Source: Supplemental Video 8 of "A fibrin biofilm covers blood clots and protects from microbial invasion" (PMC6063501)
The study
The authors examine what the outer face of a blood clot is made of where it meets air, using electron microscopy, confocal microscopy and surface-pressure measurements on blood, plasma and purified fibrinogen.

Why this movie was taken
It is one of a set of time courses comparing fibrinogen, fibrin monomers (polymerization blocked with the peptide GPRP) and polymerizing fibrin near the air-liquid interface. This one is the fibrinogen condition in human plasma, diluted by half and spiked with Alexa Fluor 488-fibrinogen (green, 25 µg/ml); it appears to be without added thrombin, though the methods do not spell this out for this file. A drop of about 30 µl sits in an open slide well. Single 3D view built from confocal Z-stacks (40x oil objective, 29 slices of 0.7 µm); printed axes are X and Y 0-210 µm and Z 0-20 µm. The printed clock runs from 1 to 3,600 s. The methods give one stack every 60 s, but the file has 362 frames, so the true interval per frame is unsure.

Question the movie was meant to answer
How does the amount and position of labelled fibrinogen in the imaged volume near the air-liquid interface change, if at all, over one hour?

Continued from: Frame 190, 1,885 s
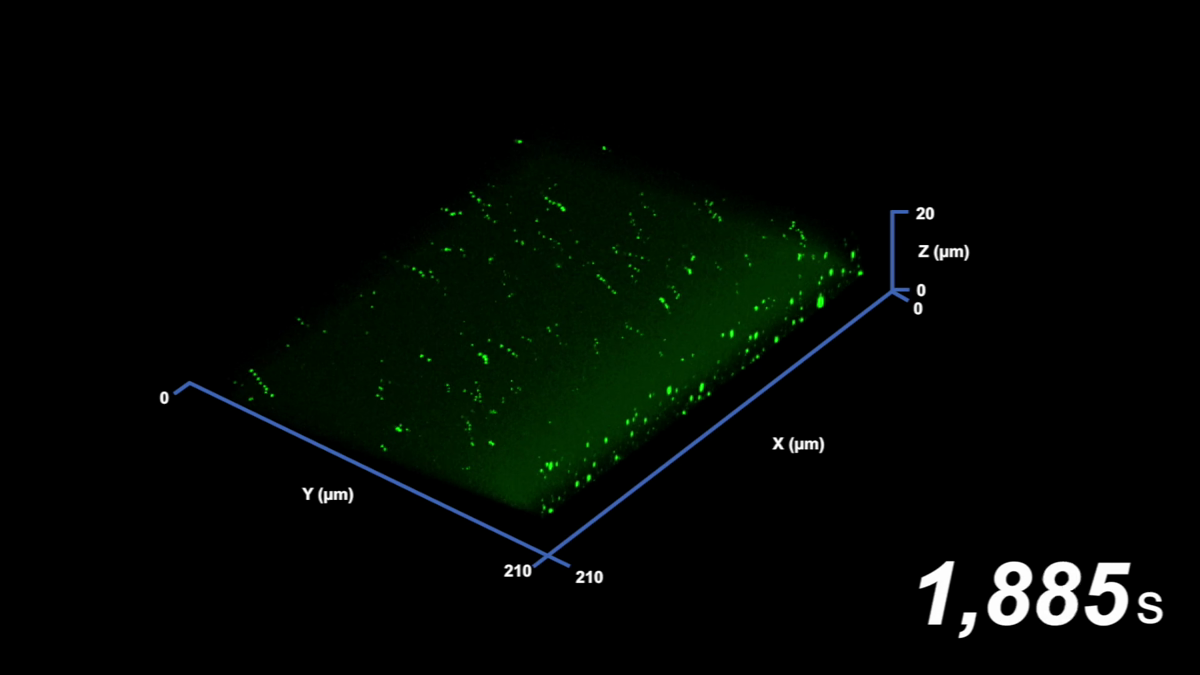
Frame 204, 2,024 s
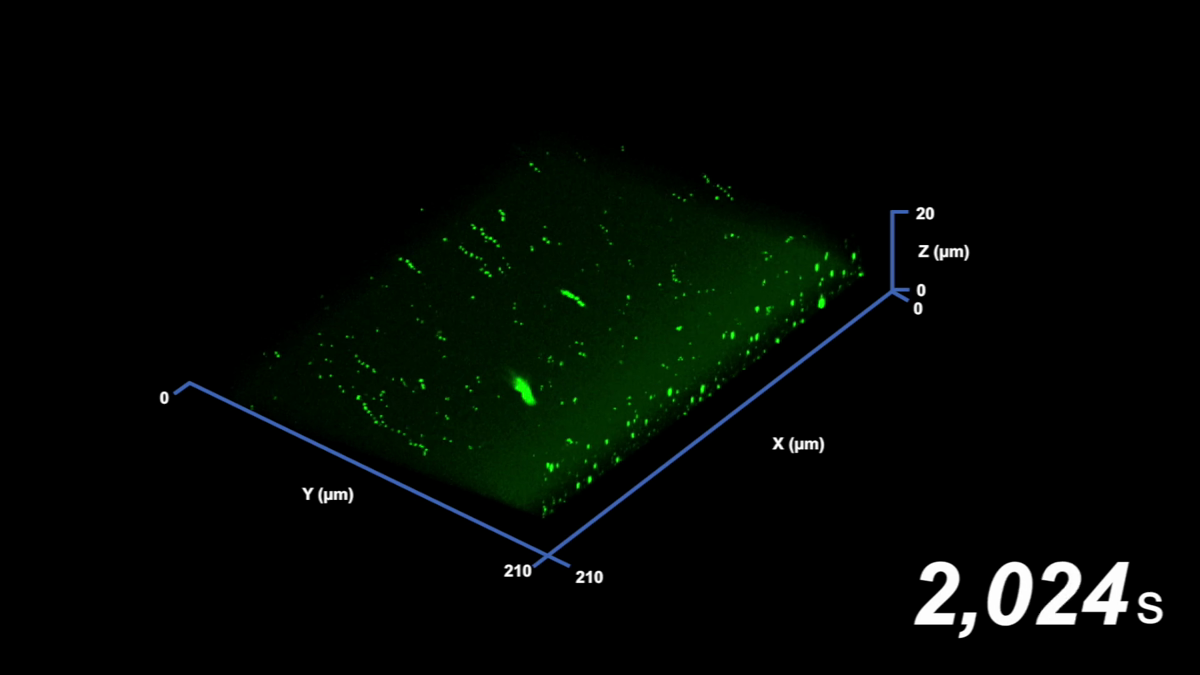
Plasma flow continues to bring large fibrinogen aggregates through the volume, so the gap at 1,885 s was temporary. Two large bodies are present away from the near X edge by 1,955 s, without clear predecessors. By 2,024 s the one further from that edge has gone, probably downstream. A smeared body lies roughly 15-20 µm downstream of the other's earlier position. If it is the same aggregate, it moved at only about 0.2-0.3 µm/s, suggesting that flow varies with depth or time; a different body entering the volume could look the same. A smaller elongated body is also new.

Along the near X edge, the compact body and most specks stay in place, with little common shift, while a few faint specks join them. Other specks that appear just behind the outermost row also persist. They probably sit higher on the same upright boundary, where companion movies of the study show a continuous sheet, so the attached population is spreading over its depth. The diffuse signal behind it does not grow. Aggregates elsewhere still rearrange, and no fibres form.

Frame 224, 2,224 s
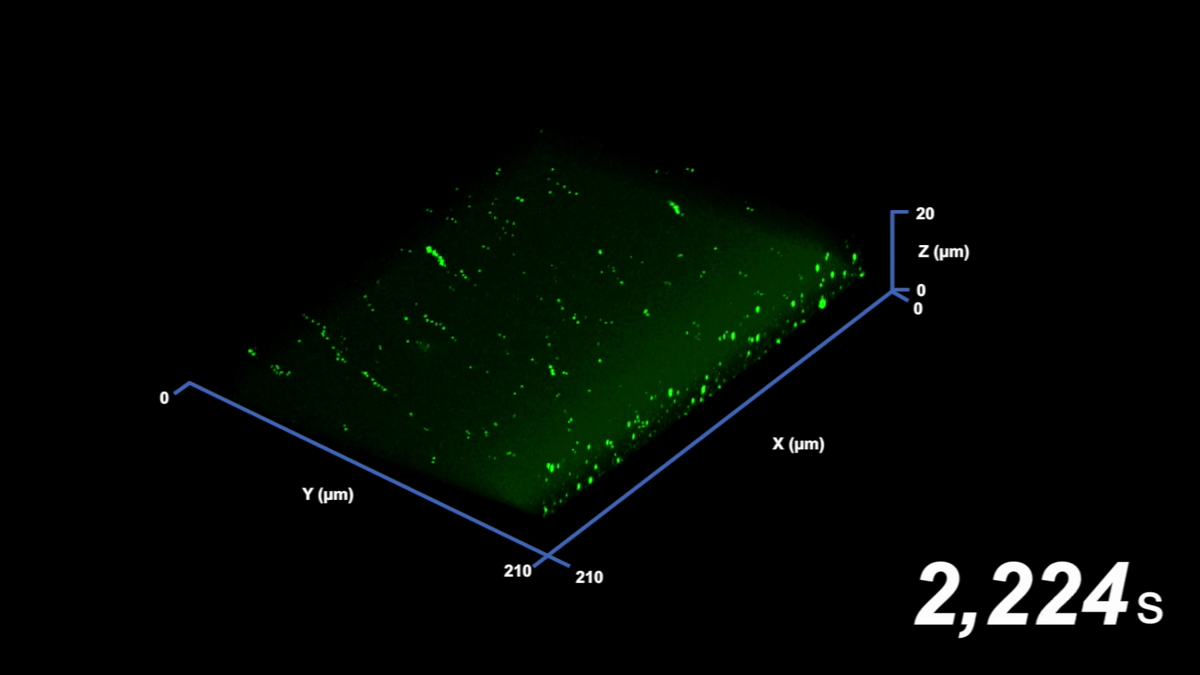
Flow through the still-liquid plasma now looks uneven, as if layers move at different speeds. The large smeared aggregate seen at 2,024 s has a likely, much dimmer counterpart about 30 µm further from the near X edge by 2,094 s. By 2,194 s only a faint patch remains, roughly another 30 µm along. That is somewhat under 0.5 µm/s, and the steady dimming suggests that the aggregate is leaving the imaged depth, though it could be breaking up. Two brighter elongated bodies could have travelled about 80 µm between stacks, over twice as fast, but these matches are less secure. Speeds that differ with depth would fit evaporation- or surface-driven flow.

Along the near X edge, the compact body and most outer specks remain in place with almost no shift, so attachment is lasting. Few specks join them, so accumulation there is slow at present, and the diffuse fibrinogen signal behind them has levelled off. No fibres form.

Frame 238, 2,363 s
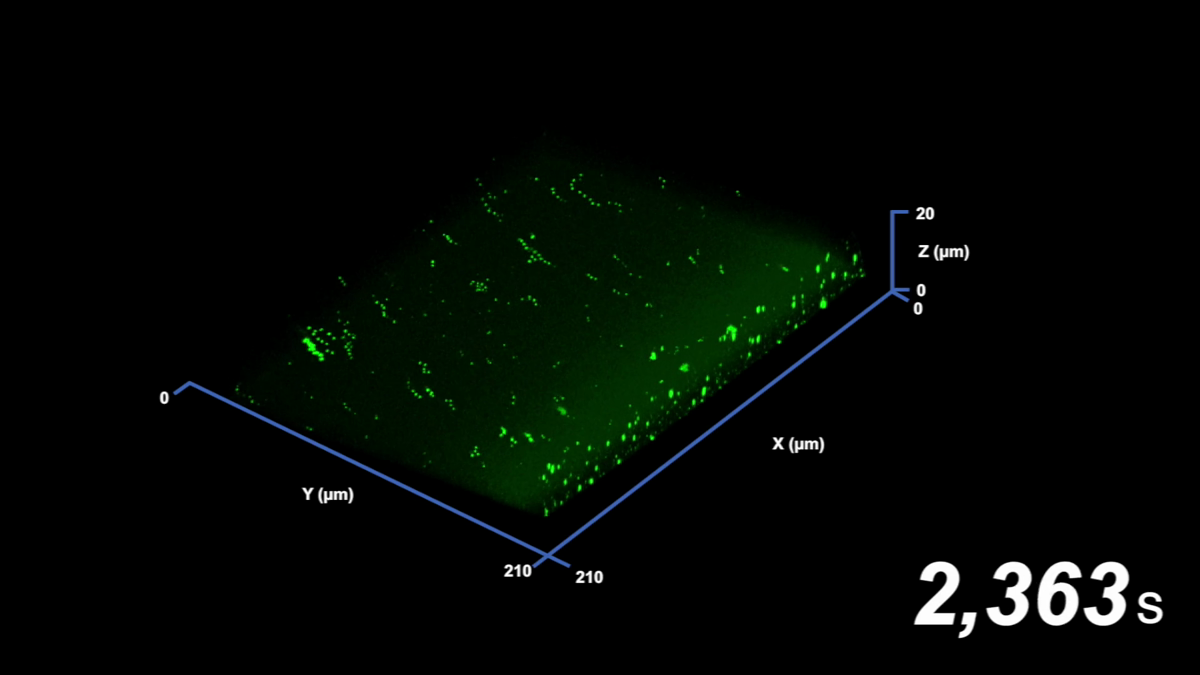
Flow still carries large fibrinogen aggregates through liquid plasma, and two likely matches agree on its pace. One elongated body from 2,224 s reappears about 55-60 µm further from the near X edge by 2,244 s, in the next distinct stack. Two parallel bodies newly seen at 2,244 s probably correspond to the cluster about 50-55 µm downstream by 2,313 s. Both suggest about 0.8 µm/s, making the earlier faster estimate less convincing, though slower layers remain possible. The cluster combines one bright body with several dotted trails. Neighbouring aggregates travelling together could produce this; so could a loosely bound aggregate breaking up.

Along the near X edge, the compact body and outer specks stay in place while others fill in above and behind them, probably higher on the same upright boundary, and the attached signal rises by nearly a fifth. A larger clump appears there by 2,313 s. Capture or newly exposed surface could explain these additions; the clump's attachment is untested. The diffuse fibrinogen signal changes little, and no fibres form.

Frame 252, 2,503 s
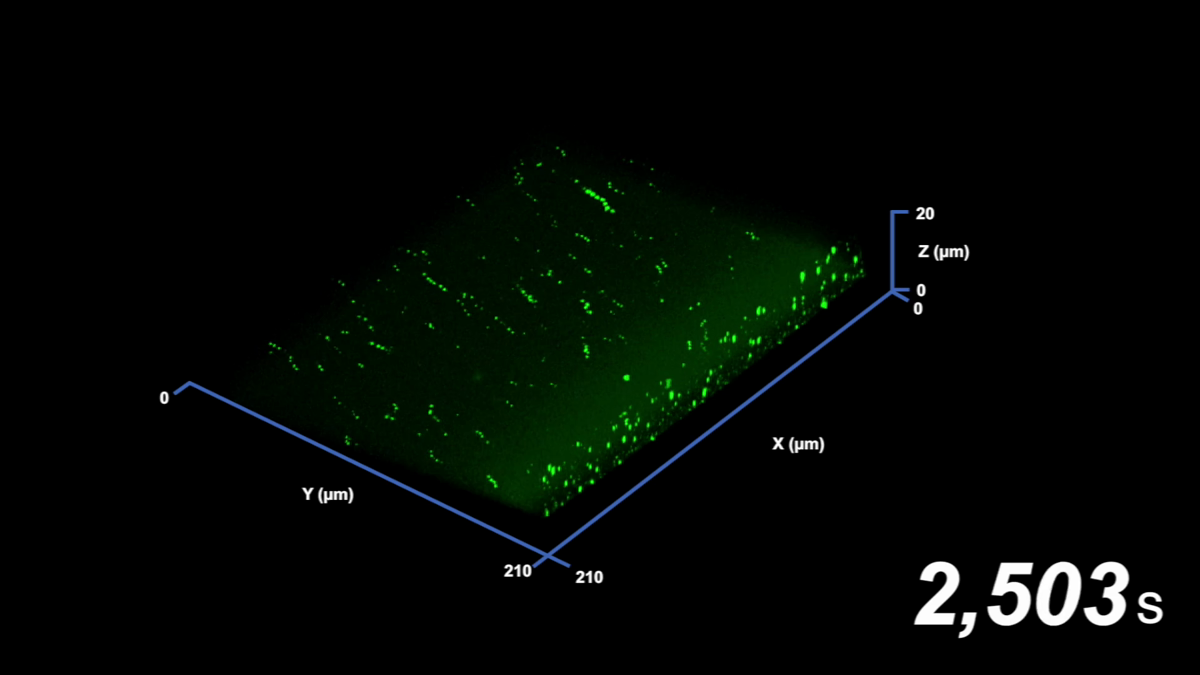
Plasma flow is still clearing and replacing fibrinogen aggregates, while near the X edge only some of those that arrive stay. The large cluster seen at 2,363 s is gone by 2,383 s; it lay near the downstream side, so it probably left the field. A bright beaded body appears on the far side from Y = 210 by 2,453 s without a clear predecessor. Like many smaller trails now, its beads run roughly along the flow axis, as expected of an aggregate drifting during the Z scan and not of a growing fibre.

The larger clump noted beside the near X edge is no longer evident at 2,503 s, so it was probably passing or only weakly attached. The compact body and most outermost specks remain in place, and the attached signal keeps rising by about a tenth, as aggregates are captured or more surface is exposed. The diffuse fibrinogen signal holds close to the edge but starts to weaken deeper in the drop, so it no longer follows the attached population. No fibres form.

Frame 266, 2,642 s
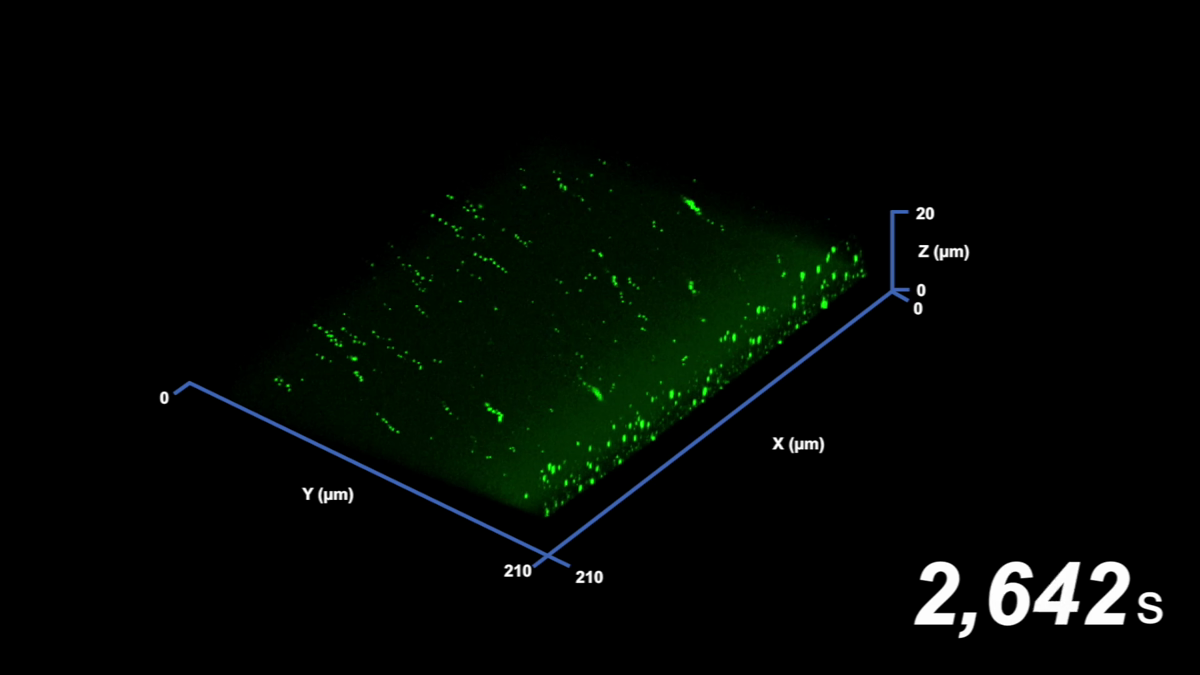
Plasma flow keeps sweeping fibrinogen aggregates through the volume while the attached population changes only slightly. The beaded body seen at 2,503 s is gone by 2,523 s, presumably carried out of the field. Another large body enters near the X = 0 side and has a likely counterpart roughly 35 µm away by 2,593 s, mainly further from the near X edge. That is about 0.5 µm/s, a little below earlier estimates. Dotted trails become longer and more aligned with the flow by 2,593 s, probably because flow was faster during that Z scan.

Along the near X edge, the compact body and most outer specks stay fixed. Just behind them, a bright speck shifts slightly by 2,523 s; by 2,593 s a smeared body lies close by instead. A weakly held aggregate pulled loose would explain this, as would one passing body replacing another. The diffuse fibrinogen signal is nearly unchanged beside the edge and slightly weaker deeper in the drop, so this reservoir in the plasma is not growing. No fibres form.

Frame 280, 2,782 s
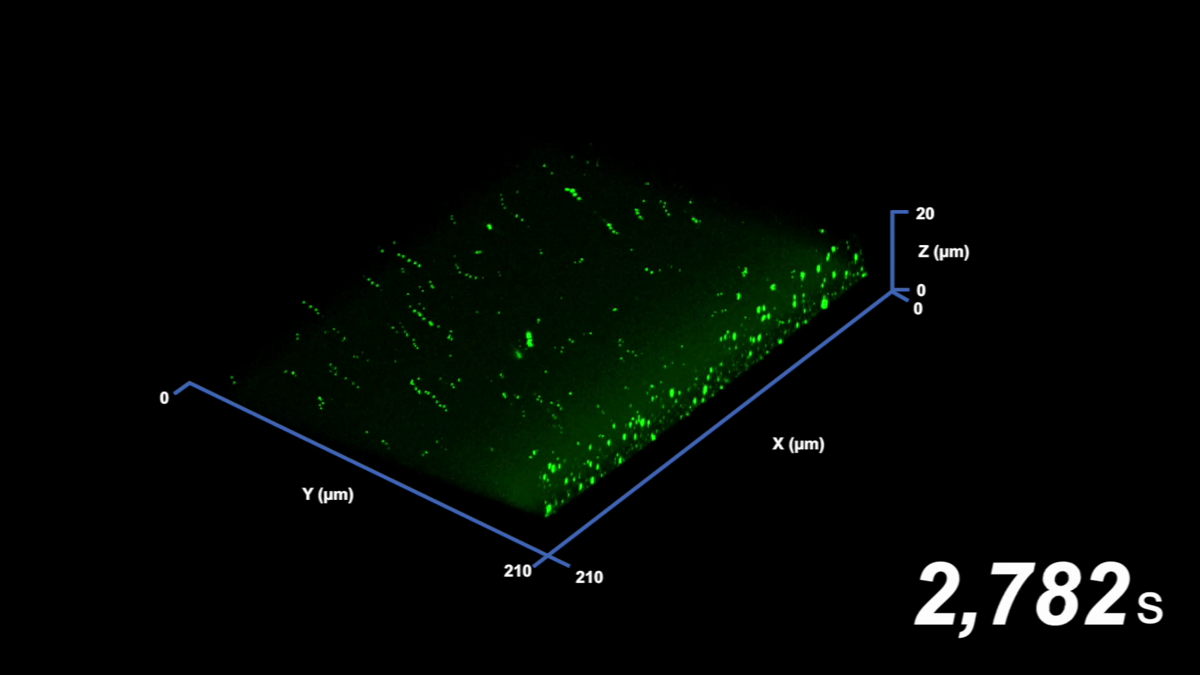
Liquid plasma still carries fibrinogen aggregates past a mostly attached population, and their flow again looks layered. Two large bodies at 2,642 s, one near the X = 0 side and one toward X = 210, have likely counterparts 50-60 µm further from the near X edge by 2,662 s, in the next stack, or about 0.8 µm/s. A third, between them and nearer that edge, seems to move only about 20 µm, then roughly 30 µm more by 2,732 s, at about half that pace or less. If these matches hold, slower layers lie alongside faster ones, strengthening the earlier idea of depth-dependent flow driven by evaporation or surface tension. By 2,732 s the two faster bodies are gone, probably downstream.

Attached and diffuse fibrinogen now part ways. Along the near X edge, the compact body and most specks stay fixed, more specks fill the upright boundary and the attached signal rises by about an eighth, through capture or newly exposed surface. The diffuse signal meanwhile falls by about a tenth, and by a fifth some 50 µm into the drop, so the haze retreats toward the edge. Bleaching, loss of dissolved tracer or a change in focus could each contribute. No fibres form.

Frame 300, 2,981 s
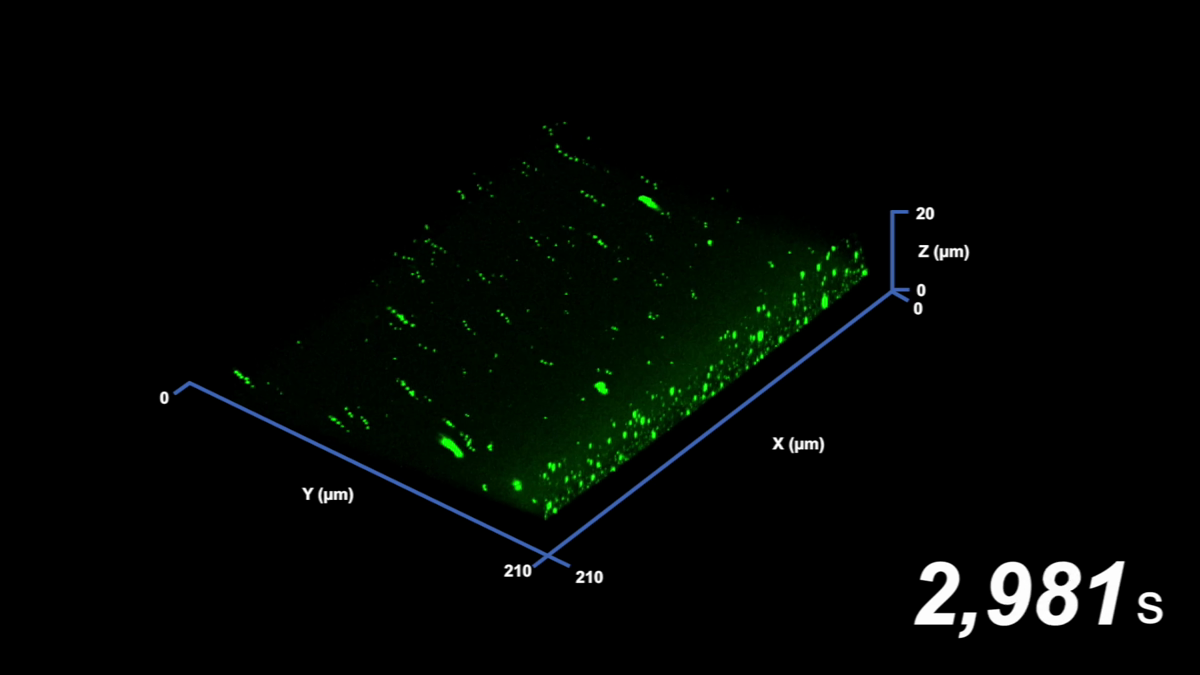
Plasma flow still moves fibrinogen aggregates in bulk, and one clear match shows it. A bright body and its dim neighbour, mid-field at 2,782 s, become a pair with the same spacing by 2,812 s, in the next stack, about 45 µm further from the near X edge, or about 0.65 µm/s. The dim one has brightened, probably by entering better focus in depth. Both are gone by 2,882 s. Others seem to travel the same way at only 20-35 µm between stacks, which again suits layered flow. Large bodies at 2,981 s mostly lack secure predecessors.

Along the near X edge, the compact body and most specks stay fixed, and fine specks continue to fill in between them, captured or newly exposed. The diffuse fibrinogen signal falls in every stack, by about a quarter in total, and survives best right beside the edge. Attached aggregates do not dim with it, so a general loss of focus or of excitation is unlikely. Dissolved tracer may be bleaching, or leaving the plasma by aggregation, capture or flow. No fibres form.

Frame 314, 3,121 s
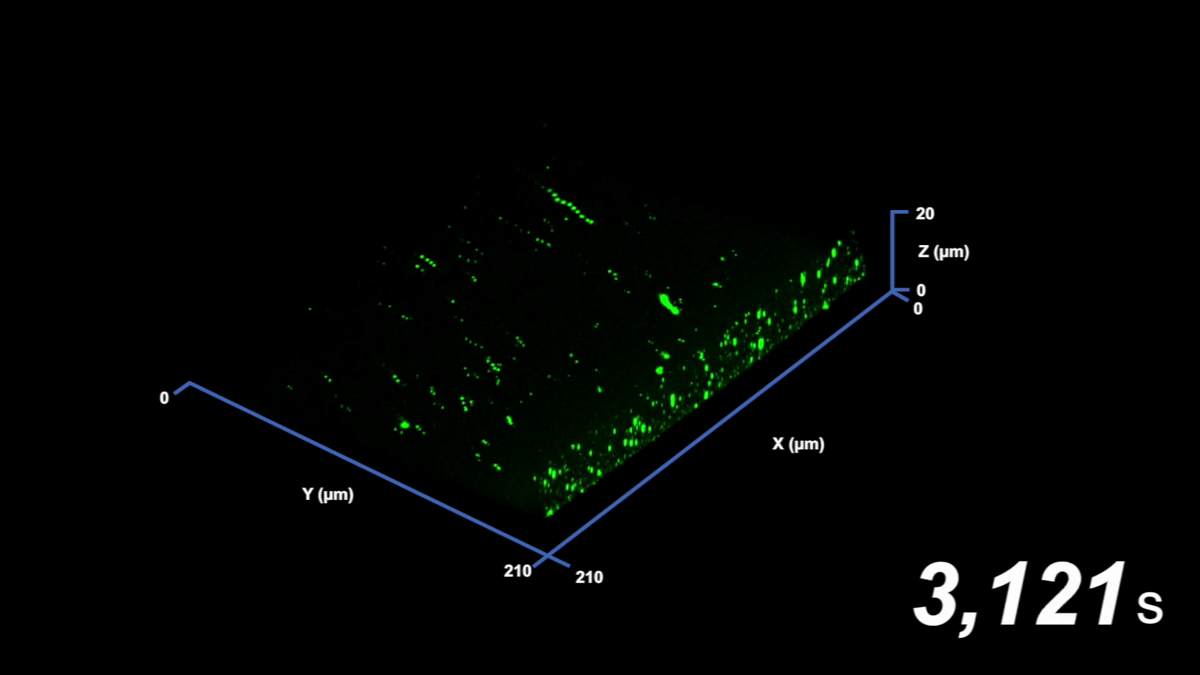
Fibrinogen's diffuse signal collapses while attached aggregates remain. The haze has already lost about a quarter in the stack shown from 3,051 s, then nearly halves again by 3,121 s, the steepest step in a decline under way for several minutes. Along the near X edge, the brighter held specks keep their brightness. They shift together by 1-2 µm in depth, and the lowest fringe of fine specks disappears while the compact body near X = 0 looks cut short. A small movement of the surface or stage probably carried the bottom of the attached layer out of the imaged depth. So small a shift hardly explains the loss of haze tens of micrometres into the drop, which is likelier to be a change in the plasma's fine or dissolved tracer, or in its detection.

Plasma still flows. Two bodies at 2,981 s have likely counterparts roughly 35 and 40 µm further from that edge by 3,051 s, about 0.5-0.6 µm/s, within the earlier range. By 3,121 s one may survive as a dim patch further along, while a large mid-field body and a long beaded trail have appeared. The trail runs roughly along the flow and probably records one drifting aggregate. No fibre network forms.

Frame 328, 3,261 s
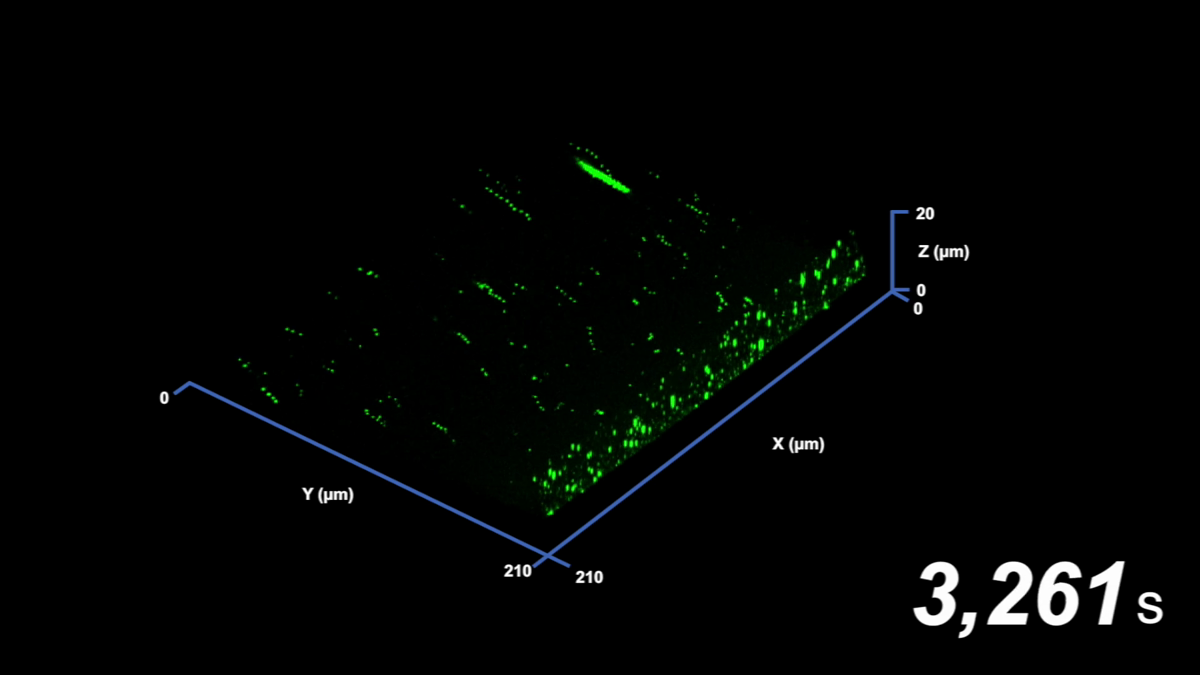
Attached fibrinogen aggregates hold their ground while plasma still flows past them. Along the near X edge, the brighter specks keep the positions and brightness they had at 3,121 s through two further distinct stacks, with little common shift. They fill an upright strip as tall as the imaged depth, and few persistent aggregates lie anywhere else, as expected if the air boundary stands along this edge. The diffuse signal loses another quarter by 3,191 s, then stops falling, at about a fifth of its earlier peak. Haze can thus be nearly lost from the plasma without detaching what the boundary holds.

Elsewhere, the mid-field body and long beaded trail are gone by 3,191 s, probably carried away. By 3,261 s a bright body about 30 µm long appears on the far side from the near X edge, without a secure predecessor. Its length runs along the flow, parallel to many dotted trails, so it is probably a large aggregate smeared as it drifted during the Z scan. Nothing branches from it, and no fibrin network forms.

